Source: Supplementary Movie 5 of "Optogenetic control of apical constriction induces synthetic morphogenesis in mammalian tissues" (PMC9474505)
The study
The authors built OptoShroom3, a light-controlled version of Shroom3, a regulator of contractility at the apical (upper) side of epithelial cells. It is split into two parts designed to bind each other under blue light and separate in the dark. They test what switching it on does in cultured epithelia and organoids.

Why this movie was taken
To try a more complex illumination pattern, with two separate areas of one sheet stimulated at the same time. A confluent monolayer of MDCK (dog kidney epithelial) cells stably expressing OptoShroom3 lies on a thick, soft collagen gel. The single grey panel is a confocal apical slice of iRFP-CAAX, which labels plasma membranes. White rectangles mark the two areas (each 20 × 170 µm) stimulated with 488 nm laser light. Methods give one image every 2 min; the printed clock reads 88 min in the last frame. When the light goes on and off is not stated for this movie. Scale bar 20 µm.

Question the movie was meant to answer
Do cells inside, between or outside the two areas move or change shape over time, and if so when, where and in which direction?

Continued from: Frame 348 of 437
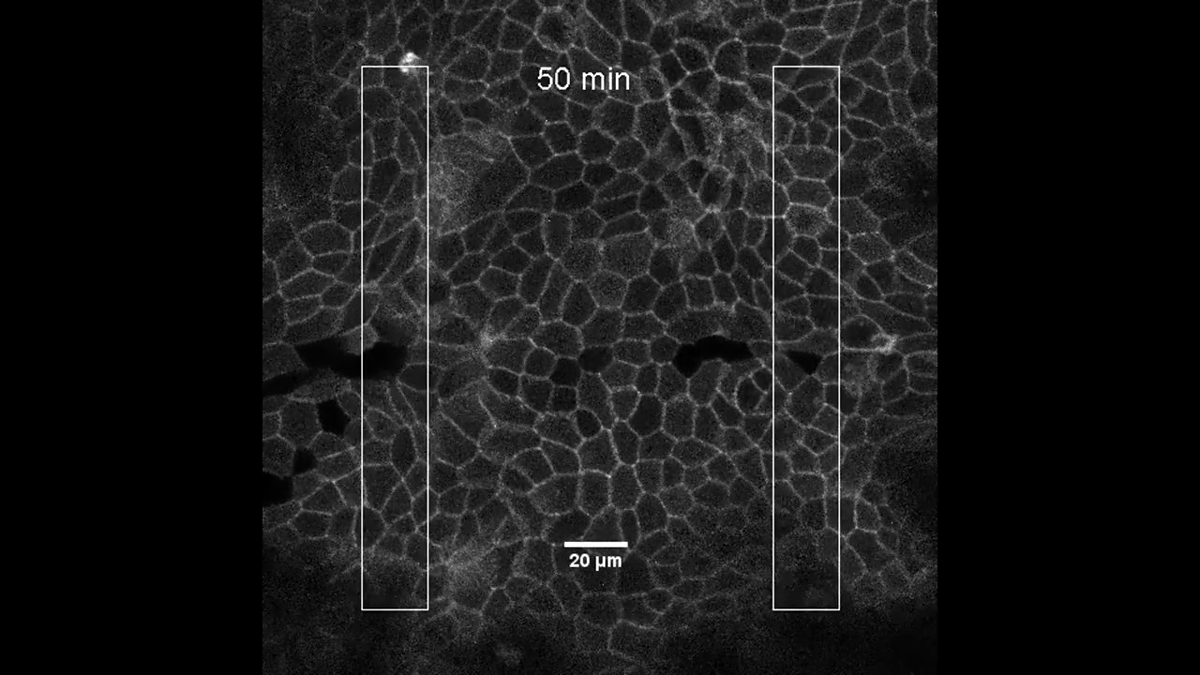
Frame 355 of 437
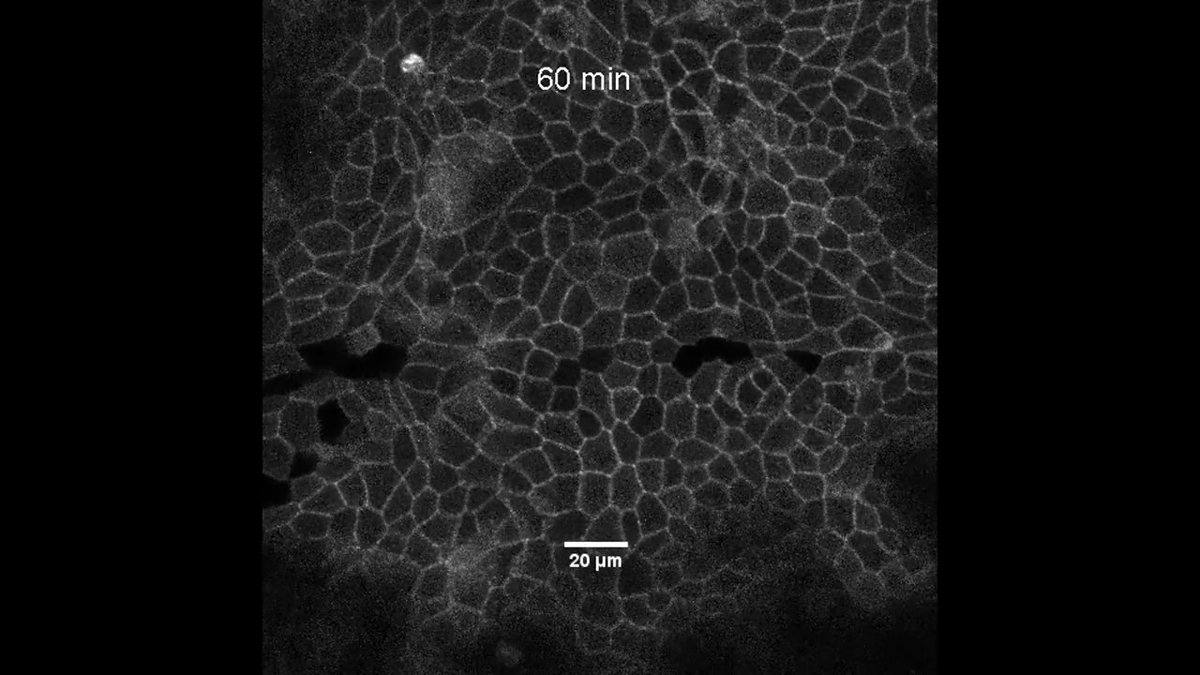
The strips come close to a contractile plateau. From 52 to 58 min, with the rectangles on, cells inside stay near 90% of their resting apical area, and landmarks beside and inside both strips shift by only about 0.3 µm. Apical myosin tension is probably now nearly balanced by what it has deformed: the outer sheet drawn in on either side, the cells between stretched by about 3%, and the soft gel beneath.

When the rectangles vanish at 60 min, all these strains still hold. The image was probably taken within two minutes of the last blue light, before OptoShroom3 pairs had separated and myosin force had fallen far. Some outlines inside the strips look slightly sharper in this one image, but the change is small and brief, so it says little about a change in cell height.

Beyond the far strip, the suspected extruding cell's bright point has opened into a small bright ring by 60 min, still wedged between joined neighbours.

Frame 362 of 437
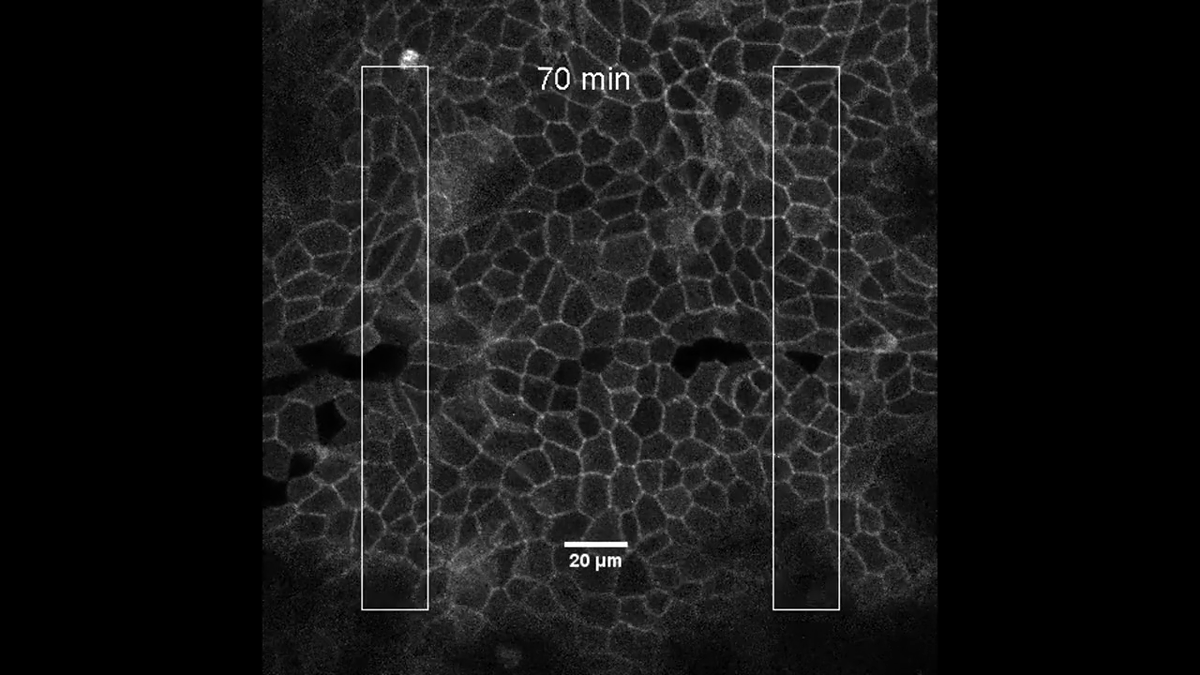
The epithelium goes through its second release as a partial, elastic recoil. OptoShroom3 pairs probably come apart once the light is off, Rho kinase leaves the apical actin, and stretched junctions and the deformed gel pull the sheet back. With the rectangles absent from 62 to 68 min, the strips widen by about 1 µm each and cells inside regain about half of their lost area. The small signal-free patch outside the first strip slides outward by about 1 µm, back to its resting place. Tissue beyond the far strip moves 0.8-0.9 µm the opposite way and stops about 1 µm short, and the triangular patch widens slightly. The small labelled cell in the first strip's patch recovers little, under 0.5 µm. Some constriction therefore persists, perhaps through slow myosin turnover or remodelled junctions.

The cells between the strips shorten back as their stretch falls from about 3% to 1.6%, tissue on either side retreating toward the midline.

At 70 min the rectangles are back, yet the sheet remains in its relaxed position, as this image probably caught the very start of the light.

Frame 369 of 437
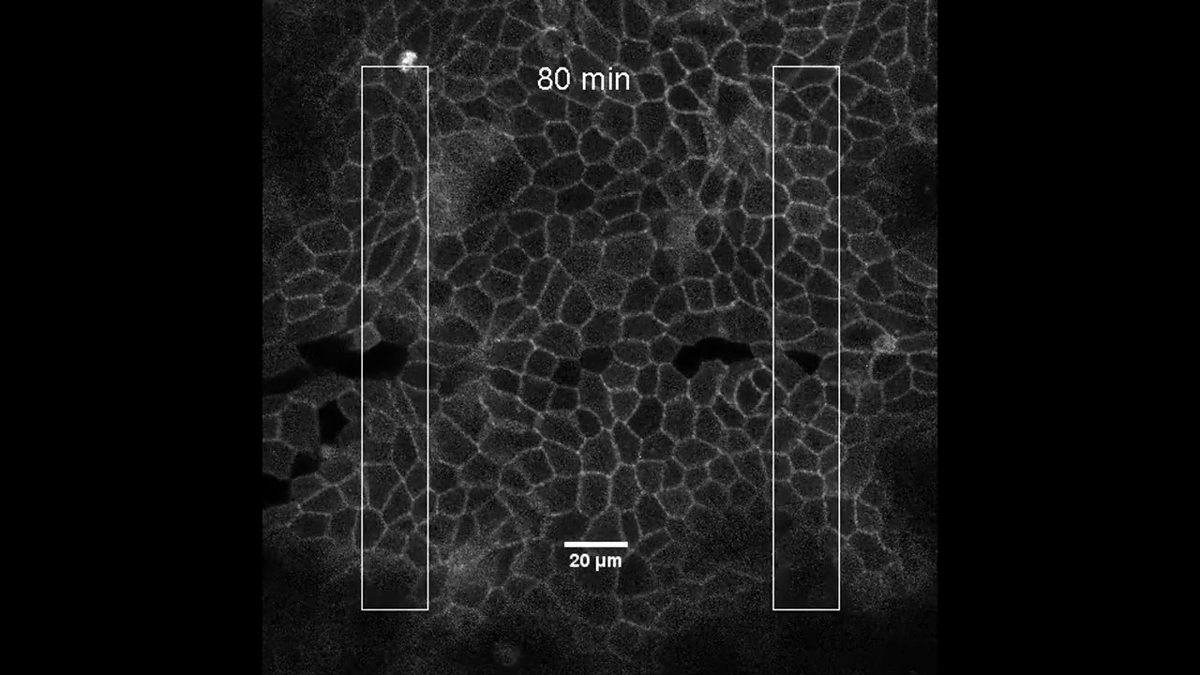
OptoShroom3 probably rebuilds apical tension for the third time, reversing the recent recoil. With the rectangles on throughout, the reversal is already visible at 72 min: each strip has narrowed by about 0.3-0.4 µm, and outer tissue has come in by about 0.2-0.3 µm on both sides. By 80 min, tissue beyond the first strip lies about 0.7 µm further in, tissue beyond the far strip about 0.5 µm the opposite way, and cells inside are back near 91-93% of their resting area. The cells between the strips stretch again, from about 1.6% to 3%, because both of their sides are drawn outward while the midline stays. The fast start and slower continuation match the earlier pulls and fit quick pairing of OptoShroom3 followed by gradual myosin loading.

Beyond the far strip, the suspected extruding cell keeps a broad bright profile beside joined neighbours. Because this is the replay, it clarifies the first viewing's timing but adds no independent repeat.

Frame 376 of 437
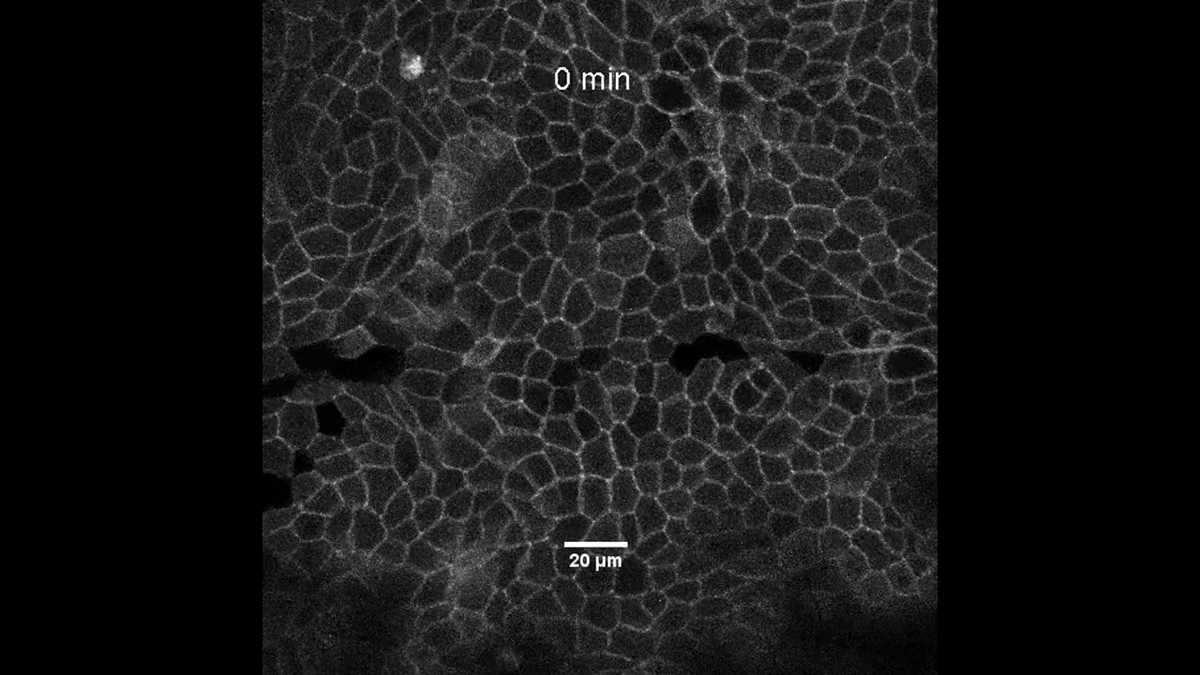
The contracting strips stay close to a third plateau through 88 min, with the rectangles still on. Cells inside remain near 90% of their resting area and landmarks move within about 1 µm, so OptoShroom3-driven apical tension is probably balanced by the stretched sheet and gel. The far strip's triangular patch still shortens slightly at its outer corner, so the load has not fully settled.

The clock then returns to 0 min, another replay rather than recovery. Against this resting sheet, both strips are about 2 µm narrower when strained, and the triangular patch has lost about a fifth of its area. The signal-free patch between the strips has shifted whole, about 1 µm toward the far strip, while tissue near the first strip has moved the other way, so the cells between are stretched by about 3%. Outlines dim beyond both strips and along the lower margin but persist centrally, which suggests the outer sheet left the apical slice, perhaps by tilting on the soft gel, more than uniform bleaching.

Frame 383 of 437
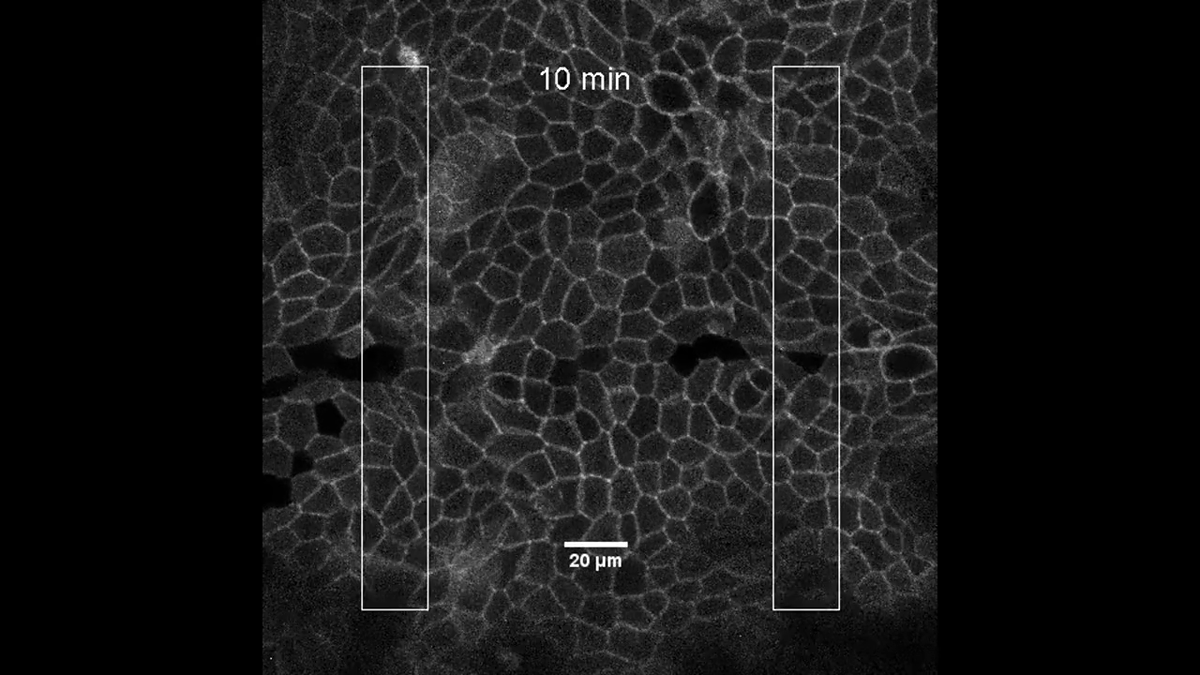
The sheet is replaying its unlit baseline, and apical tension is again balanced: landmarks inside, between and outside the strips stay within about 0.2 µm through 10 min, and apical areas stay constant to about 1%. These are the same cells, so it adds no independent control, but it shows how quiet the sheet is before the light.

Two probable extrusions are already under way before the rectangles appear. The small bright cell between the strips loses its crisp outline and becomes a hazy, rounded mass by 8-10 min, while the suspected extruding cell beyond the far strip is already a small ring. Both processes therefore probably begin as ordinary cell turnover, not as a product of OptoShroom3 contraction, though later pulling could affect them.

At 10 min, as the rectangles appear, nothing has moved yet. Outlines soften slightly across the whole sheet, lit and unlit alike, which is more likely a focus fluctuation than an apical height change in the strips.

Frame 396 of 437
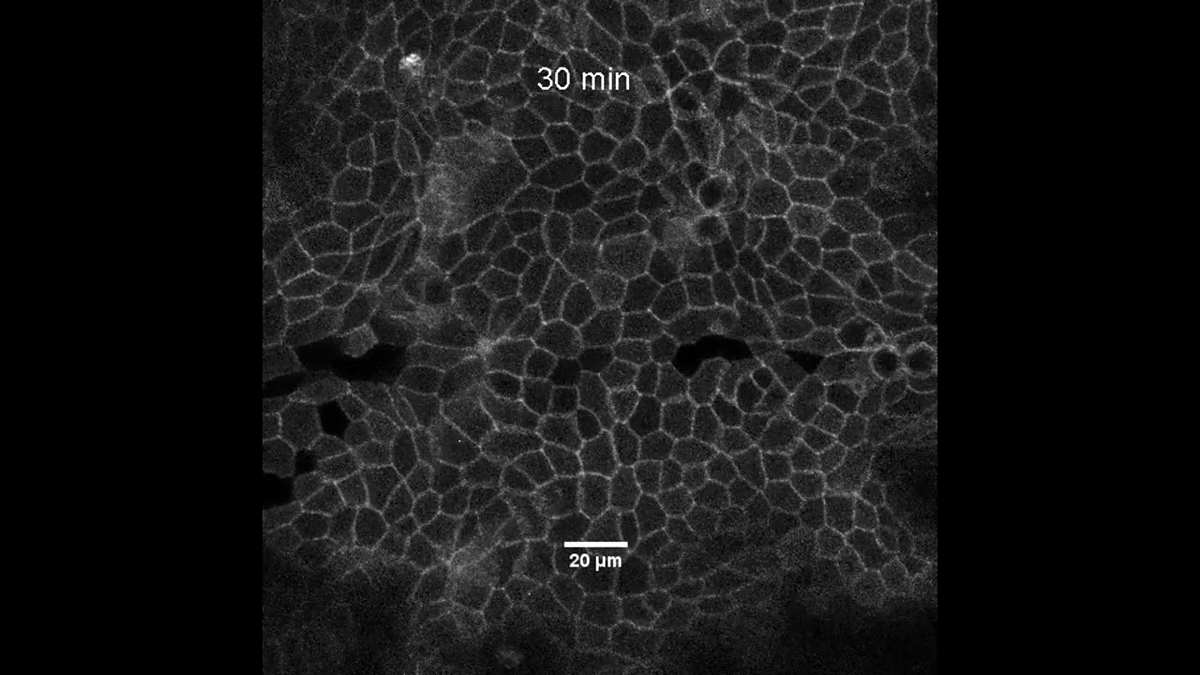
Each strip draws tissue in from both sides, with the pull from outside the far strip the strongest. As OptoShroom3 pairs recruit Rho kinase and apical myosin force builds through the replayed first pulse, tissue beyond the far strip comes in by about 1.7 µm and tissue on its inner side by about 0.9 µm. Around the first strip the two sides are nearly equal, about 0.8 µm each. Locally the balance differs: at the first strip's large signal-free patch both ends move in the same direction, the outer one by about 1.3 µm and the inner by about 0.7 µm, and the triangular patch shortens by about 1 µm from its outer corner. Such differences probably reflect uneven stiffness and packing. The cells between, pulled both ways, stretch by about 2.4%, and their midline barely moves.

The hazy mass between the strips shrinks as borders converge on one point from about 24 min, as neighbours probably close over an extruding cell. The three divisions replay outside the light.

At 30 min, with the rectangles gone, the strain still holds.

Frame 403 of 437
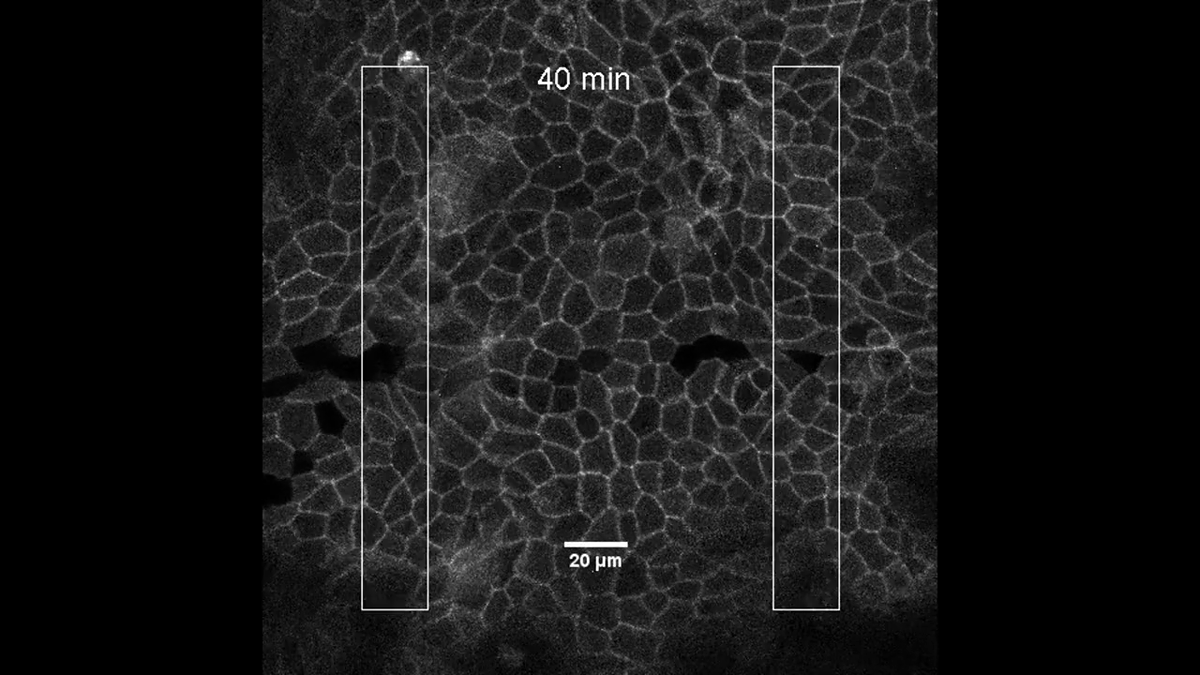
The sheet replays its first release, and the recoil again looks elastic, but how complete it is depends on place. With the rectangles absent, OptoShroom3 pairs probably separate and myosin force decays, letting the stretched surroundings and deformed gel pull back. Movement is clear by 32-34 min and mostly over by 38. Tissue beyond the first strip returns to its resting position, whereas tissue beyond the far strip goes back only half way, by about 0.9 µm. Cells inside regain about two thirds or more of their lost area. Between the strips the stretch halves to about 1.2%, mainly because tissue near the far strip retreats toward the midline while that near the first strip hardly recovers. Part of the narrowing, about 0.5 µm in the first strip and 1 µm in the far one, therefore remains.

The far daughter pair stays round through 34 min, then loses its round outlines by 36-40, probably respreading as mitotic cortical tension falls.

At 40 min the rectangles return, with no renewed movement yet.

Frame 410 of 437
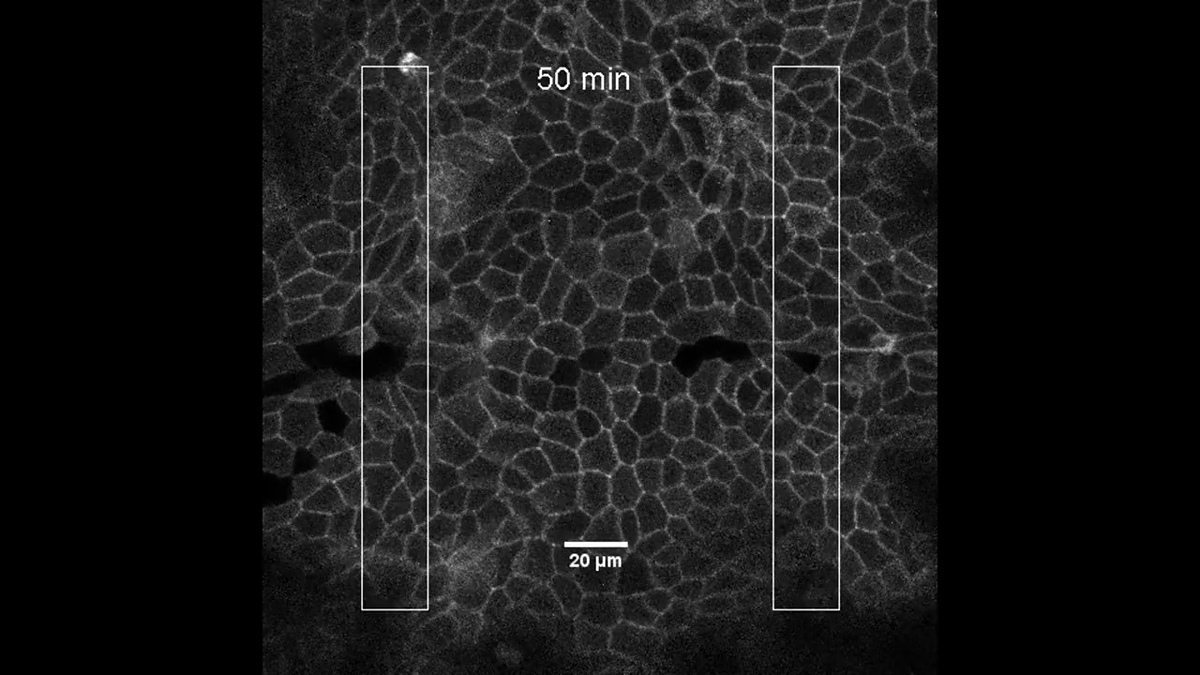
OptoShroom3 probably rebuilds apical tension in both strips, and the sheet again draws in from both sides. With the rectangles on throughout this replayed second pull, movement has already begun at 42 min and continues to 50. Over these minutes both strips narrow by about 1 µm and cells inside lose a further 5-6% of their apical area. Tissue beyond the two strips comes in by about 0.7 µm on each side, and signal-free patches beside the first strip lean toward it by a similar amount. Inside the pair, tissue moves outward by about 0.5-0.6 µm toward each strip, so the cells between stretch from about 1.2% to 2.9%, while the midline stays nearly still. The outer edge of the far strip's triangular patch moves in by over 0.5 µm as its inner edge stays fixed, a local asymmetry.

Beyond the far strip, the suspected extruding cell is a ring at 42-46 min and a compact bright point by 50, with neighbours still joined; it may be tightening or moving through the slice.

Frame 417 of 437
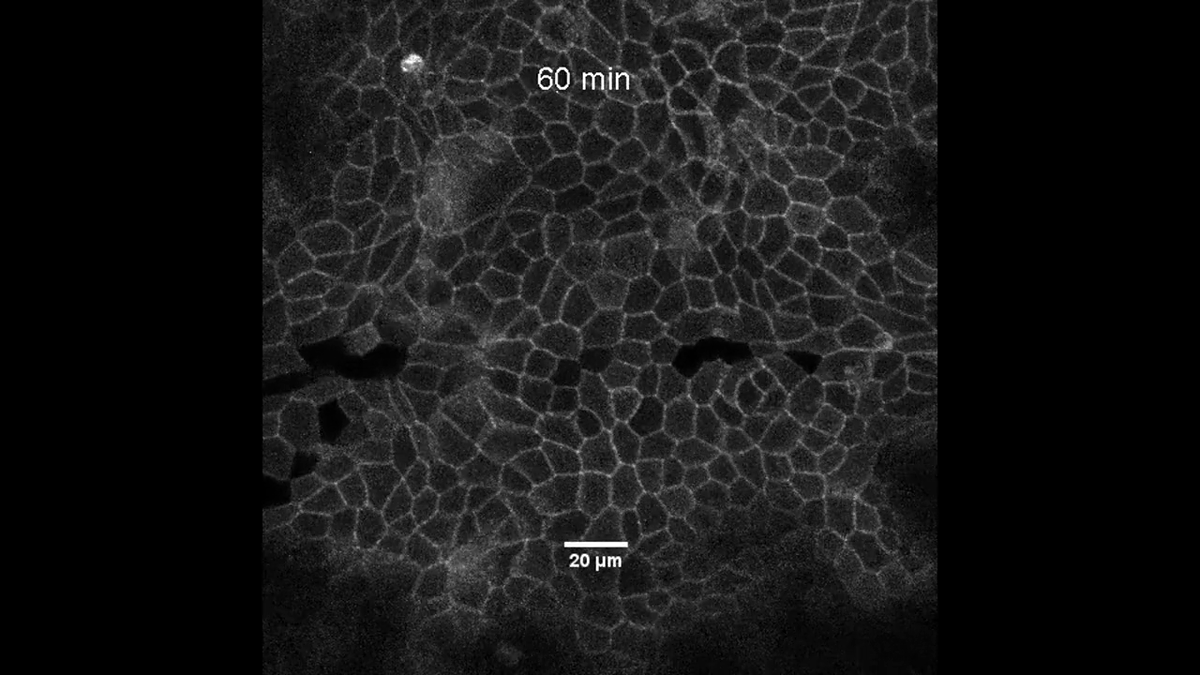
The strips hold close to their second contractile plateau through this replay. From 52 to 58 min, with the rectangles on, cells inside stay near 90% of resting area and the far strip's triangular patch and the signal-free patches beside the first strip move by well under 1 µm. OptoShroom3-driven apical tension is probably nearly matched by the drawn-in outer sheet, the stretched cells between the strips and the deformed gel.

At 60 min the rectangles vanish, yet these positions hold. The image probably follows the last light by two minutes or less, too soon for much of the myosin force to decay even though, in other work, the iLID-SspB pair separates with a half-time of about 20 s (PMC10393062). Outlines inside the strips look a little sharper in that one image, which a small focus shift could produce.

The suspected extruding cell is a compact spot at 50-56 min and a small bright ring at 60, with neighbouring borders joined.

